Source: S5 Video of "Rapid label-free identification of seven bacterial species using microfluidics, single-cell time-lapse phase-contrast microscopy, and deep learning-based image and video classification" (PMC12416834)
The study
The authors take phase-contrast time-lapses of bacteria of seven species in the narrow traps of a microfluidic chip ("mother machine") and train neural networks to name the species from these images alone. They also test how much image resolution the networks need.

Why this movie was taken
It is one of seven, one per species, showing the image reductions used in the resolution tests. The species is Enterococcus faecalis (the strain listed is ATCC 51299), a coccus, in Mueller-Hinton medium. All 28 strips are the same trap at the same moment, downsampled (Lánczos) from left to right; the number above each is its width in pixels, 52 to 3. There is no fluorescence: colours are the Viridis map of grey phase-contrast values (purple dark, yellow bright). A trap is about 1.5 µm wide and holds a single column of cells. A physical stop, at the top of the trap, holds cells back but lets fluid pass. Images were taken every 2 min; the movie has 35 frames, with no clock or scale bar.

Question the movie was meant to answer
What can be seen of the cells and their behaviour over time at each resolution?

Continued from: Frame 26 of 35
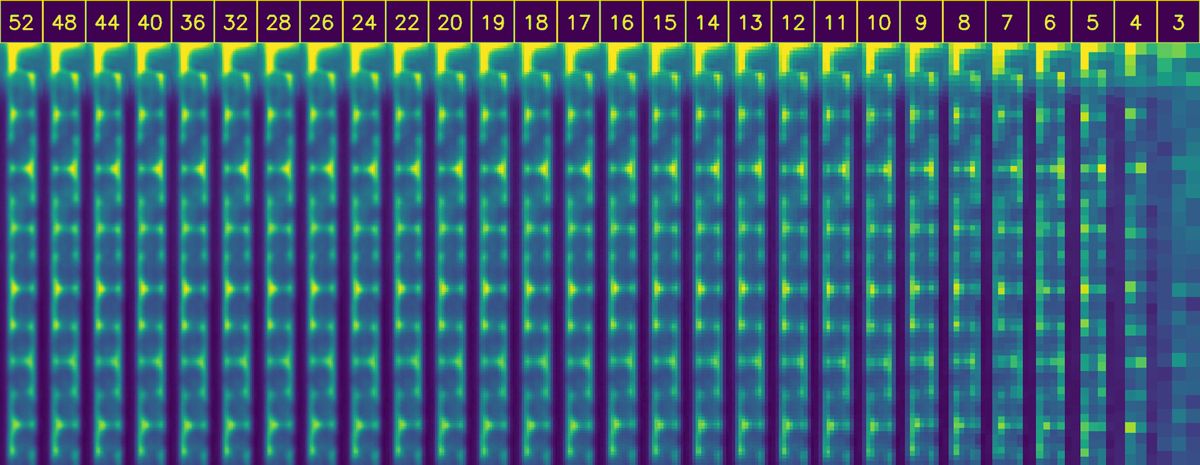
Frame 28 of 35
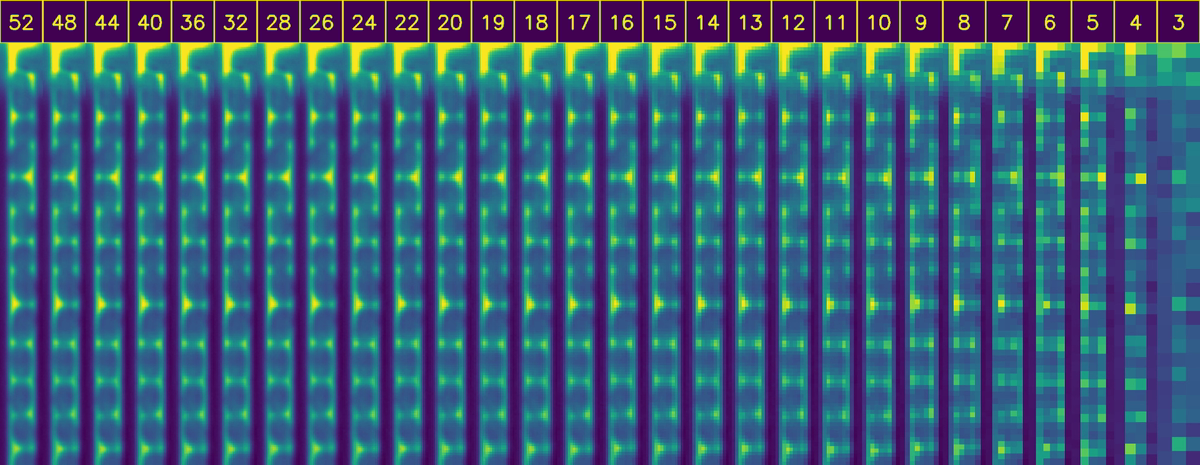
The notched body's upper daughter has probably reached a nearly finished division: the dim band between its halves strengthens and evens out until it resembles the older junction below. In the first 2 min the wedge beneath this daughter loses its remaining one-sidedness, so its lower half has straightened, which also makes a completed septum easier to see. The halves remain in contact, and whether hydrolases have split their shared wall is hidden.

Its sister follows closely. Her paired notches brighten and a dim band joins them by the end, supporting the constriction suggested earlier. Among the topmost body's daughters, the upper one's midcell marks sharpen, while the lower one's change less; neither has a strong band.

Growth continues, with displacement rising down the trap and the column gaining about 7% in 4 min. The lower half of the cell against the stop lengthens by roughly 10% and stays tilted, its end wedges still on opposite flanks, while the marks near its own middle brighten. The new bands blur into coarse steps below about 7 pixels.

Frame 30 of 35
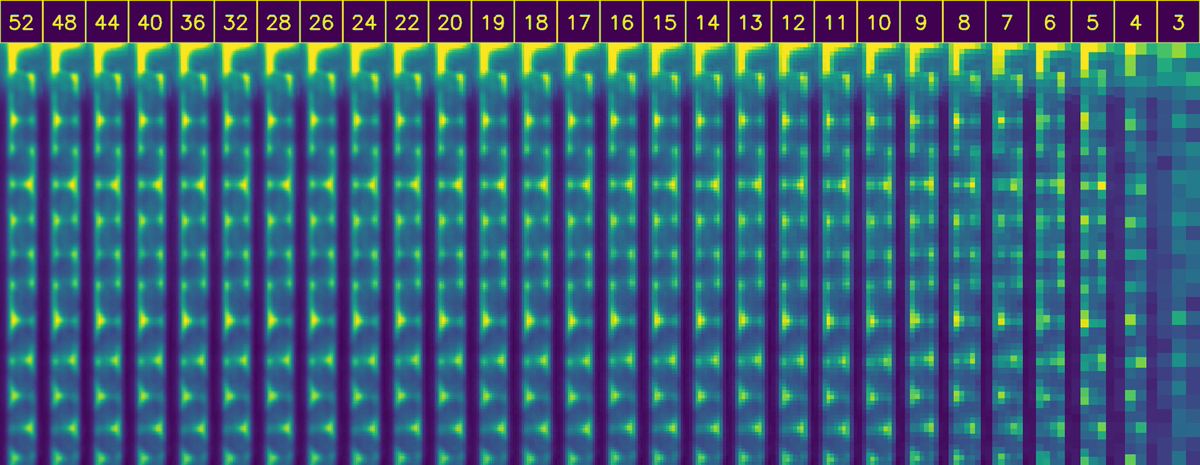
The lower column buckles, and this suggests that the halves of the notched body's upper daughter can now move separately. Through the first 2 min the band between them stays even. In the next 2 min it turns one-sided, and the three junctions below it form wedges on alternating flanks. A rigid undivided rod could not readily zigzag this way, so the septum is probably complete, though the wall may still hinge. Her sister bends similarly at her new band.

Growth above drives this compression. The lower half of the stop cell and both daughters of the topmost body lengthen by about 5–8%, while the notched body's upper daughter gains nothing along the trap and the lowest cells shorten slightly. Displacement no longer rises all the way down; it is smaller near the open end. Wall drag or an obstruction out of view could hold those cells back, so tilting, rather than stalled growth, best explains their shortening.

The upper of the topmost body's daughters gains brighter notches with a faint band between them; the lower lags. The alternating wedges remain readable to about 5 pixels but not at 3.

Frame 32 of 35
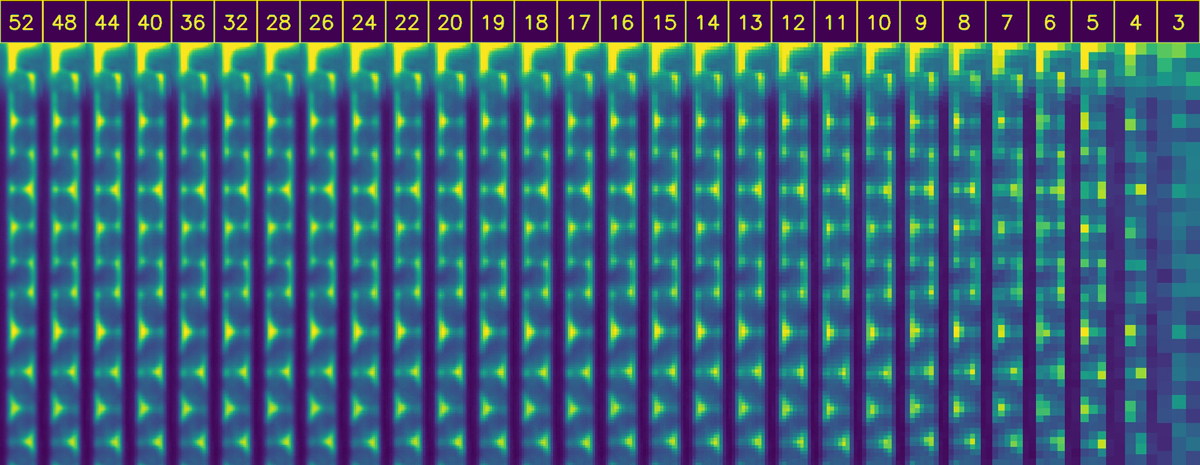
The column stalls briefly and then gives way. In the first 2 min every junction slows, the column gaining only about 1%, and the lowest cells advance less than the middle ones. In the next 2 min displacement again rises down the trap at the usual rate, carrying the lower end of the lowest cell in view past the edge. The holdup was therefore temporary, favouring wall drag or brief wedging over a lasting obstruction. The column gains about 4% in 4 min, below its usual rate, mostly in the second half.

Release does not straighten the cells: the lower wedges stay on alternating flanks, and bending now reaches the topmost body's daughters. The wedge at the upper daughter's midcell turns more one-sided, while the junction between the two and the lower daughter's notches are brighter on the opposite flank. The lower daughter's upper half leans against one wall. Flexing at the upper daughter's midcell suggests an advanced septum, though crowding could also produce the asymmetry.

The large wedges persist to about 5 pixels, but the bend within these daughters does not.

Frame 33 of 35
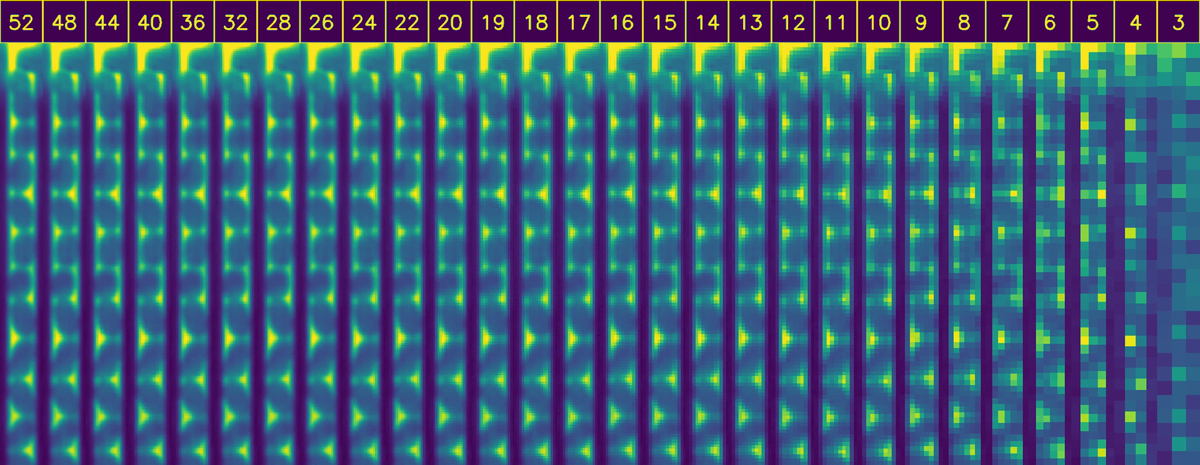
The column is back to steady growth after the stall. Displacement rises down the trap over these 2 min, with no lag in the lowest cells, and the column gains about 2.5%, close to its usual pace. This again suggests that the earlier slowdown was mechanical, not a change in growth.

Compression now shows as a sideways stagger between the topmost body's daughters. The lower daughter's upper half still leans on one wall, and the upper daughter's lower half settles more clearly against the other, leaving a brighter margin along its free flank and a slanted junction between them. The notch at the lower daughter's midcell also grows more one-sided, so it is probably bending there as its septum advances, though tilting could look similar.

In the lower half of the stop cell, the paired midcell marks brighten on both flanks and a dim band begins to join them, probably its next constriction.

At 4 pixels, junctions can drop out as cells cross pixel boundaries, and the stagger is lost.

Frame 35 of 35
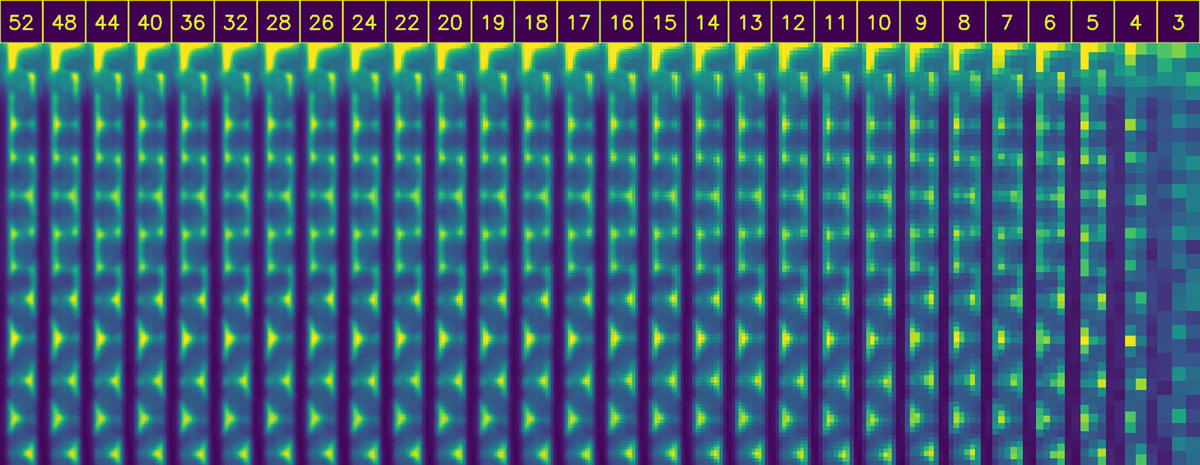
The column's outward slide nearly halts again, so its return to steady growth was brief. Over these 4 min every traced junction advances by little: those near the stop creep outward, those around the lower of the topmost body's daughters hardly move at all, and the lowest ones slip on by less than 1% of the column, against the usual 5–6%. The upper daughter, caught between, shortens slightly, while the lower cells lengthen by 2–3%. The hold therefore seems to lie in mid-column rather than only at the open end. The lower cells stay locked in their zigzag, so wall drag or wedging probably holds the column back, with cells above compressed or tilting out of plane. Slower growth cannot be excluded before the movie ends.

The upper column re-seats under this load: the wedge below the stop cell's lower half dims, and the one at the upper daughter's midcell becomes more even. The paired marks in the stop cell's lower half sharpen further, supporting its next constriction, although straightening may help reveal them; no strong band joins them.

The large lower wedges survive to about 5 pixels, the sharpening marks only in finer strips, and at 3 pixels neither cells nor divisions can be followed.

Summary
*E. faecalis* grows here as a single file, closed to cells at the stop, so all added length pushes the column toward the open end. From 0 to 54 min, displacement rises steadily down the trap, and the column doubles in about 50 min.

Divisions follow one another along the column. The notched body forms its septal band at about 10–20 min and the waisted body below it by about 24–26 min; the waisted body's daughters then slide toward the open end. The topmost long body's indentation becomes paired around 22 min and its band resembles a junction by about 34–40 min. The cell against the stop shows paired marks from about 20–22 min and a distinct band by about 44 min. A second round follows: the topmost body's daughters carry midcell marks by 40–44 min, and the notched body's daughters form their own bands at about 50–54 min. Crowded cells tilt, right themselves and buckle into a zigzag. The lower cells lag from 54 min, the whole column slows at 58–60 min, recovers, and nearly stops at 64–68 min.

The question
The movie answers it partly. From 52 to about 10 pixels, cell outlines, bands, growth and tilting can be followed (frames 1, 8, 28), though the faintest constrictions need finer strips. Bands blur into steps below about 7 pixels. At 5, the clear junctions can still be located and the side of a large wedge read, but faint marks are often lost (frames 26, 35). At 4, about a tenth of the clear junctions drop out (frame 33). At 3, about a quarter are missed, about a quarter of the apparent ones are false, and the wedge side is lost, so neither cells nor divisions can be followed reliably. These limits come from one trap and from knowing where to look. The movie does not show what a network can use or whether other species would look different.

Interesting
1. *Early midcell marks.* The topmost body's halves show paired midcell marks by 40–44 min, soon after the junction between them emerges. The next septation may start before or just after the last one closes; in pneumococcus, another ovococcus, new FtsZ rings move out from the old septum early in division (PMC6386697). Moderate confidence, because tilting alters contrast. Test: FtsZ fusion and fluorescent D-amino acid pulses, imaged with a membrane dye.

2. *Bending at new bands.* Cells buckle at bands that formed minutes earlier (frames 14–16, 28–30), so bending may report a finished septum while wall hinges persist. Low to moderate confidence. Test: membrane dye, photobleaching of cytoplasmic GFP to detect shared cytoplasm, and a mutant lacking the hydrolase AtlA, which forms long chains (PMC9108991) and should hinge for longer.

3. *Late stalling.* Outward movement slows while the zigzag locks (frames 30–35), and in the last minutes mid-column moves least. The paper's *E. coli* trap shows no such halt at the same frames. Wedging is likely; slowing of growth by pressure is possible. The stall itself is clear, its cause uncertain. Test: longer movies in wider or lower-friction traps, measuring cell volume.

